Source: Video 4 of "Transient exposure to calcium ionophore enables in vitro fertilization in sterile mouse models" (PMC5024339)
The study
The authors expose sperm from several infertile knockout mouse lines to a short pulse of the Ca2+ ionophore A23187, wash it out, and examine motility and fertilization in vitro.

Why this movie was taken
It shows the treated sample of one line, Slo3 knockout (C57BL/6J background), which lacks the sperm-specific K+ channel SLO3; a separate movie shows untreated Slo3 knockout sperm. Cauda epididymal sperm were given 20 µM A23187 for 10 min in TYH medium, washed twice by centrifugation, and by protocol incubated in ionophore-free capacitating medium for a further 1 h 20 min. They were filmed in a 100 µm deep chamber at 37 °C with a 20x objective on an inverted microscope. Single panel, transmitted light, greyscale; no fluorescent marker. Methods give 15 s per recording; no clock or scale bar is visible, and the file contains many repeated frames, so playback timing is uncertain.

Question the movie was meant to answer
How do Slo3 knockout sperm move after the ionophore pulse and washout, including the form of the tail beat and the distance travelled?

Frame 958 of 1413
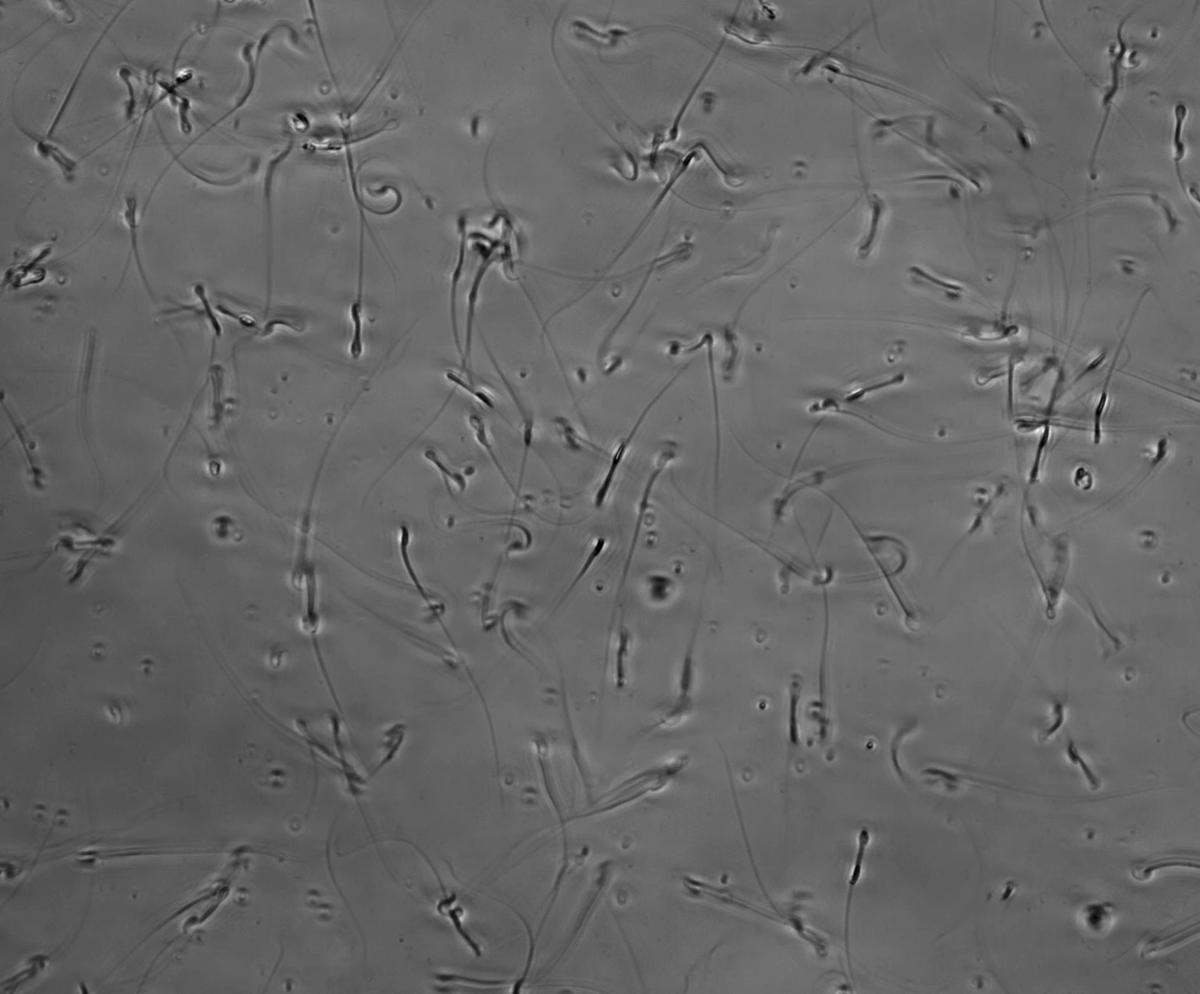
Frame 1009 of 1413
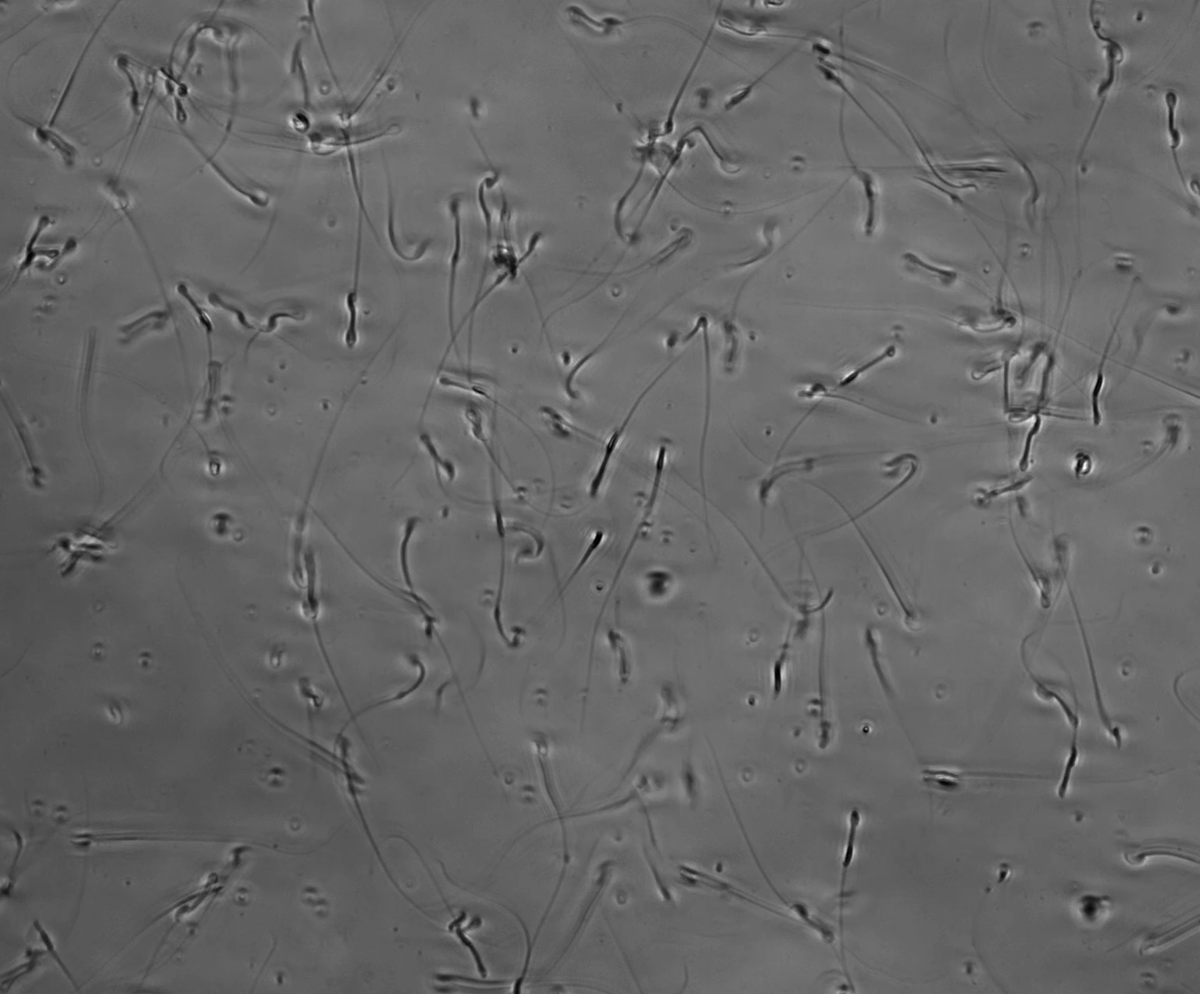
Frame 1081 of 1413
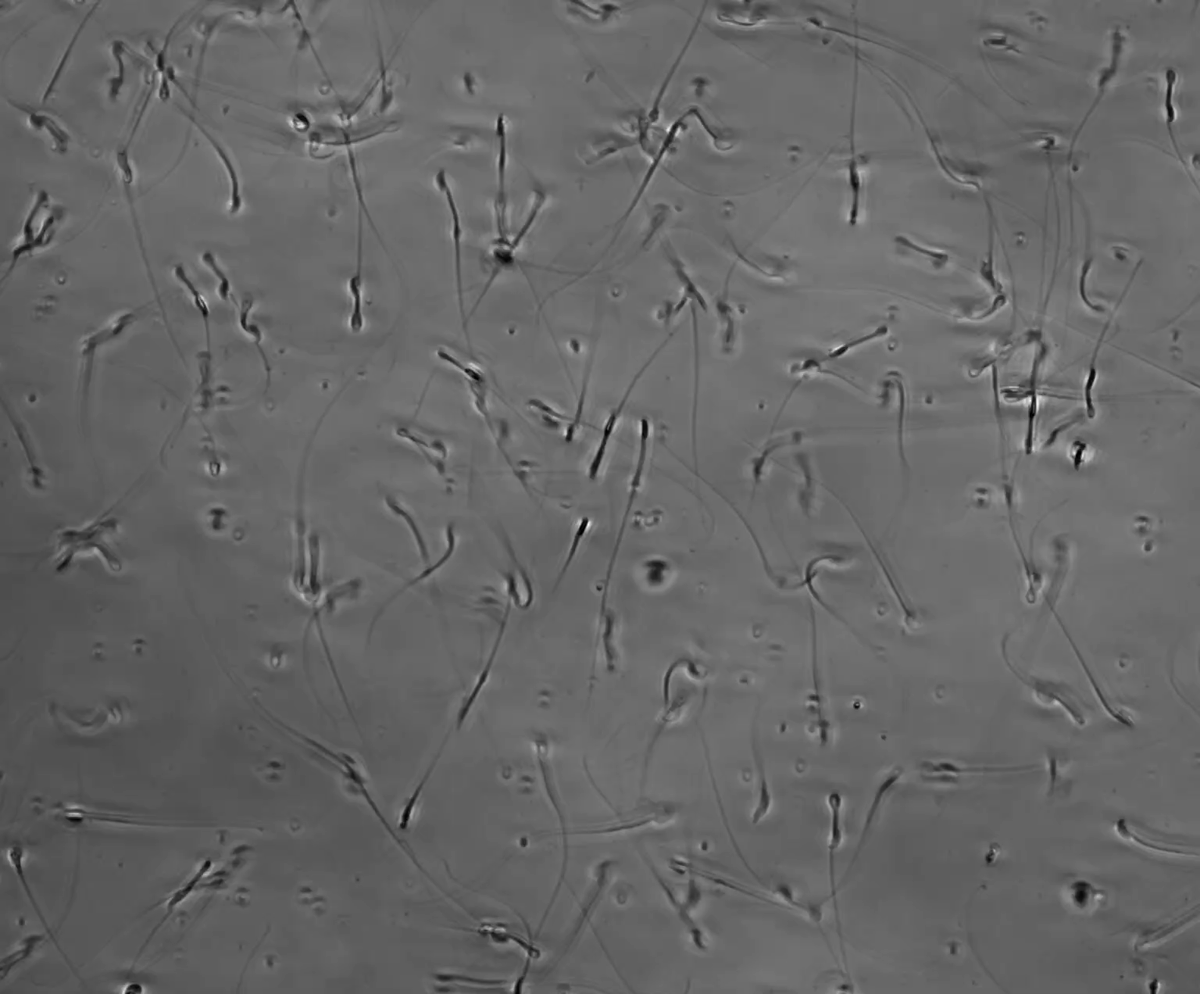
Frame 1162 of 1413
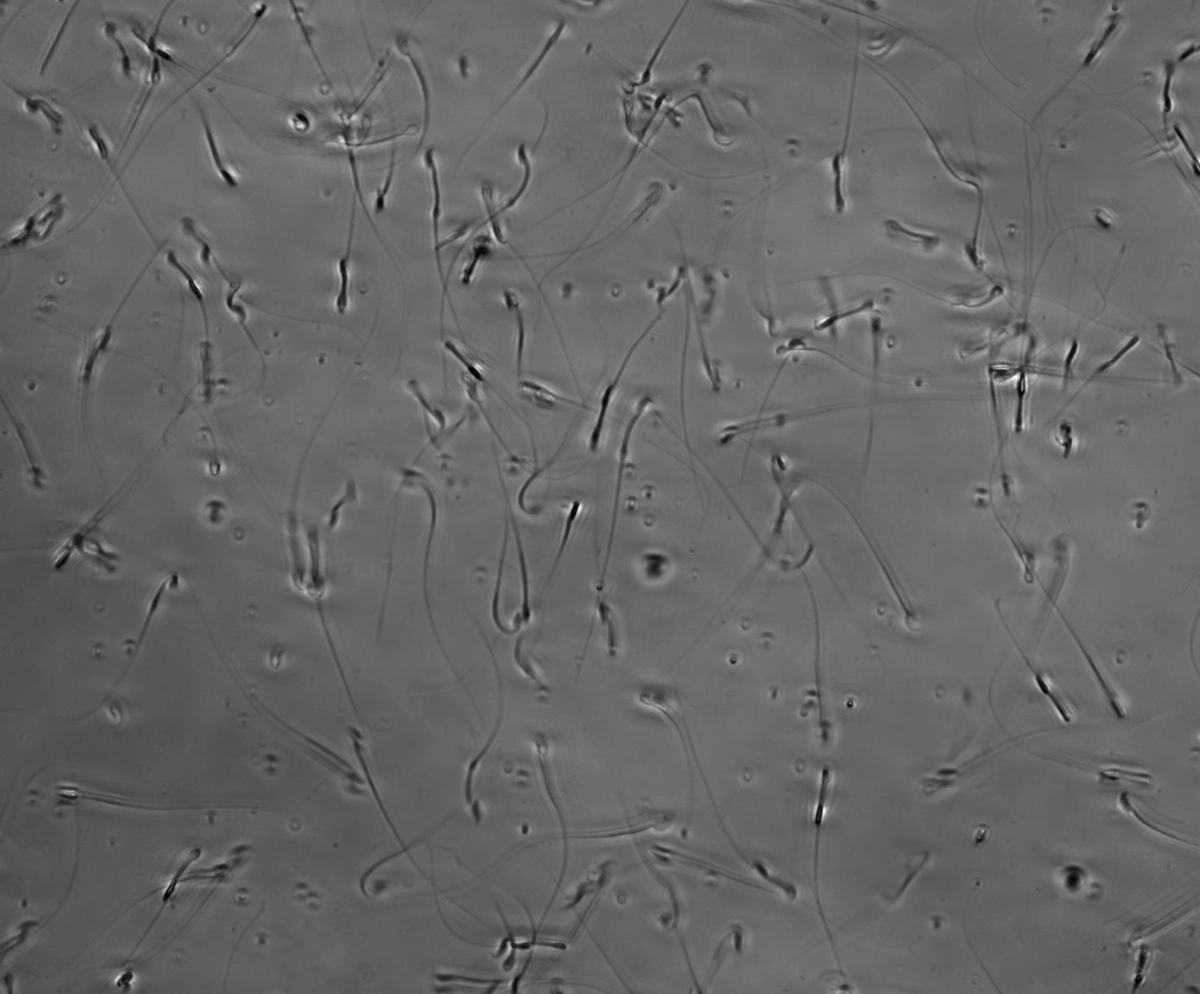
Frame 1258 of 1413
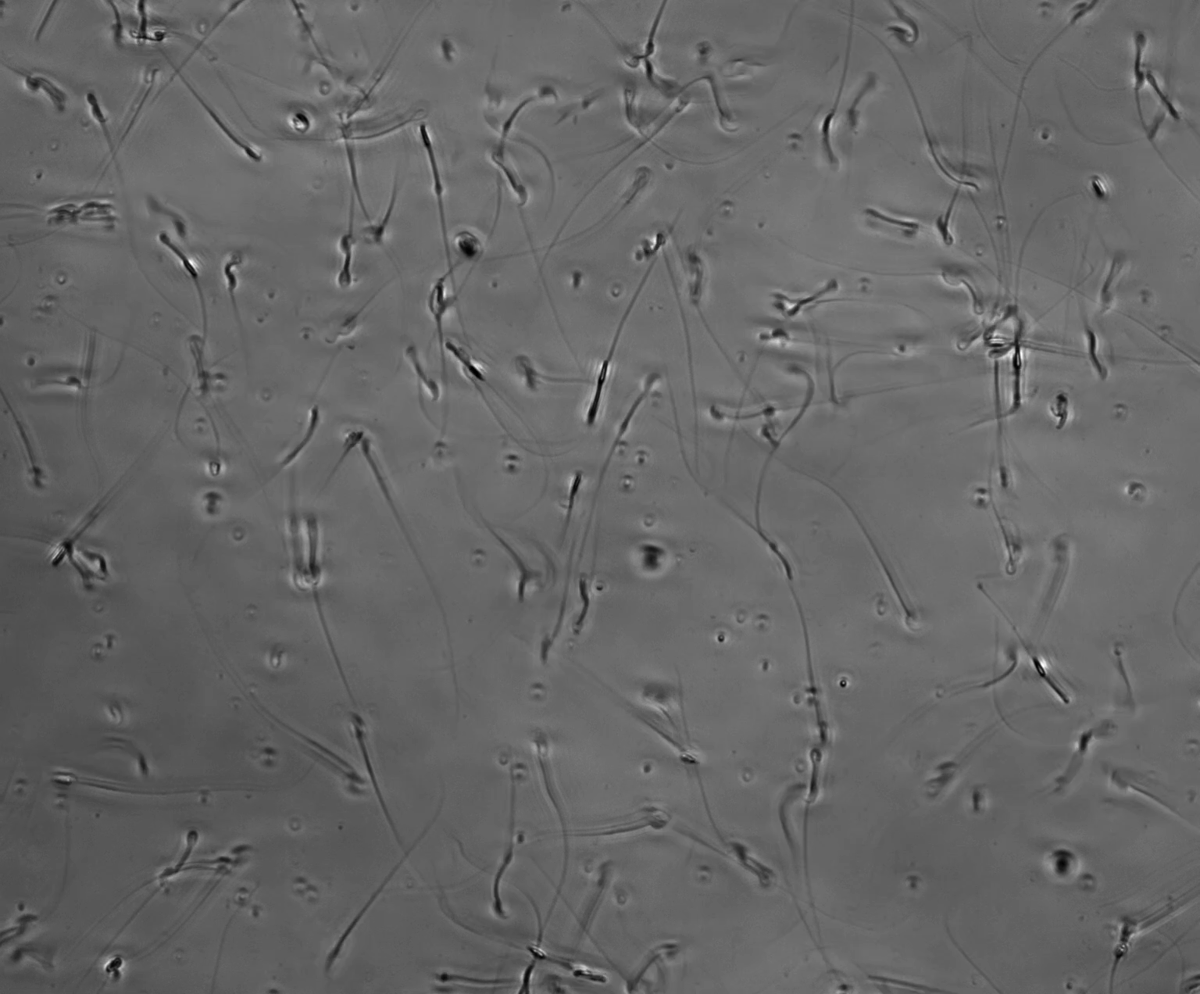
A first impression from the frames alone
A held U-bend releases abruptly, and its position on the tail is uncertain. The U keeps almost the same form in the sheets from 1008 through 1249 while other sperm cross it, then is nearly gone by 1258. A long hold with quick release is unlike a continuous beat. The notes call it a front-end bend, but in the close-ups at 1209 and 1249 the free end of the U tapers without an obvious hooked head, so it could instead lie in the principal piece of a cell attached elsewhere. This matters because CatSper sits in the principal piece: a lock there would point to a different local cause than a stiff midpiece. Release by collision is another option, since a cell lies nearby at 1249-1258.

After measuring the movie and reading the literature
Sperm held a front-end U-bend, then beat again
One sperm in a crowded field of ionophore-treated Slo3-knockout mouse sperm kept its front end in a U for about 2.7 seconds or more and then went back to bending freely; the bend lay at the front of the cell, and whether the cell held it itself or was entangled with a neighbour's tail is not settled.

A sperm tail normally passes bends from head to tip several times a second. In this movie of Slo3-knockout sperm after a Ca2+ ionophore pulse, one cell kept a broad U while its neighbours moved. The question was whether the U is real, where it lies and what ended it.

Two limits come first. This is one cell and one release. And the cause is untested: there is no Ca2+ signal or dye, and the one mechanical test I could run speaks against an isolated cell. A stationary neighbour's tail crosses the free arm and sways with the U (detrended r about 0.67 in 20 images), less so with distance from it. The two are mechanically coupled or share a flow.

The U itself is real. The file holds about 174 distinct images. In 33 successive ones, frames 985-1243, the bend is never seen open; in the 30 that could be traced the turn was 118 +/- 10 degrees. That is about 2.7 s on the recording time in Methods. It was not constant, deepening from about 111 to 151 degrees, mainly in the bead region and thin limb. A bend is present from about 781, but the front end then turns end-on and a reversal cannot be excluded. Most hold images are sharp, whereas the cell blurs when moving, so a fast beat sampled in step is unlikely.

The U lies at the front. The free arm is two to five times darker than the other limb, a bead marks the base, and the limb thins over some 200 pixels. I infer head plus midpiece, with the bend continuing into the start of the principal piece. A lock far down the tail of a cell attached elsewhere is not supported, although the bend is not confined to the midpiece.

The U is present at 1243, blurred at 1252, nearly straight at 1258 and straight at 1276; bending returns at 1282 and 1375. Part of the first step may be rotation. Passing sperm did not open it earlier, but a thin tail lay at its tip just before release. The crossing tail did not recoil, weak evidence against stored tension.

Two untreated Slo3-knockout sperm hold a lasting angle near the same junction. I found no other hold-and-release, by a search too coarse to exclude it.

The paper's figures, tables and text report population motility and fertilization, not held bends. The nearest result is reversible midpiece folding at egg fusion; lasting proximal bends are known in Cris and Odf4 mutants. Dilute sperm, a midpiece dye and Ca2+ imaging would separate an intrinsic hold from entanglement.

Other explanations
1. Mechanical tether or entanglement: about 40% as main cause. For: a neighbour's tail crosses the free arm and sways with the U, less with distance from it; after release the front end lies along that tail. Against: no recoil at release (weak); the cell bends freely later with the same tail crossing. The sway could also be shared flow, and the bead positions were hand-read.
2. Principal-piece lock in a cell attached elsewhere: about 5%. Against: the free end is the thick dark end and leads after release. The bend does reach into the proximal principal piece, so that region may contribute.
3. Release by contact: about 25%. Cells touched or overlay the U at 1009-1033, 1072-1081, 1129-1162 and 1177-1195 without opening it; no head is on it at 1243-1252, but a neighbour's thin tail lies at the free tip at 1219-1243.
4. Aliasing of a fast beat: about 3%. Most hold images are sharp (99th-percentile gradient 16-22); the cell blurs to 9-11 when moving (1252, 1291, 1333). One hold image is softer (12.9 at 1195).
5. Two crossing cells: about 2%; the arc moves and opens as one.
6. Repeated frames: excluded, 33 distinct images.
7. Permanent Slo3 KO angulation: unlikely, as this cell is extended at 757 and straightens after 1258; a genotype predisposition is untested.

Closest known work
Nearest: PMC11560130 (opened). In wild-type mouse sperm at egg fusion the midpiece folds back in 61.8% and 31.6% of these unfold again. Same: reversible proximal folding. Different: minutes, after fusion/acrosomal exocytosis, with motility loss.
PMC3854790 (opened): Cris-deficient mouse sperm keep a bent midpiece in the anti-hook state, shifted by Ca2+; wild-type capacitated sperm switch between pro- and anti-hook. Different: genotype, and the sperm keep beating.
PMC9941515 (opened): Odf4 KO hairpin tail with immotile midpiece, droplet near the annulus, motile principal piece. Same region and shape; different: lasting.
PMC8536318 (opened): Spata33/calcineurin KO inflexible midpiece; stiff, not a timed hold.
PMC3618424, PMC6847974, PMC10342799 (opened by keyword): no passage found on Slo3 KO tail bends. I recall Slo3 KO papers describing bent or hairpin tails but could not open them; a lead only.
LEFT AS NEW: only that one Slo3 KO sperm after the ionophore pulse did this for seconds and then bent freely again.

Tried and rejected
Principal-piece lock elsewhere, aliasing, two crossing cells, duplicated frames. 
A purely intrinsic hold was my first reading at about 70%; lowered after the co-movement test. 
Recoil test at release: no jump in the crossing tail, but the positive control lost the limb and the track above the U was confounded by another tail. The tracker does follow a slow shift (822 to 807 px over the hold). 
Permutation p = 0.001 in a check ignores serial correlation and is not relied on. 
Backward travel of the bent cell: two debris references disagree on drift, no claim. 
Search for other hold-and-release cells: too crude for a count. 
Traces at 757 and 1309 stray onto other structures and are not used. Occluded images 1015, 1024 and 1081 left out of angle statistics.

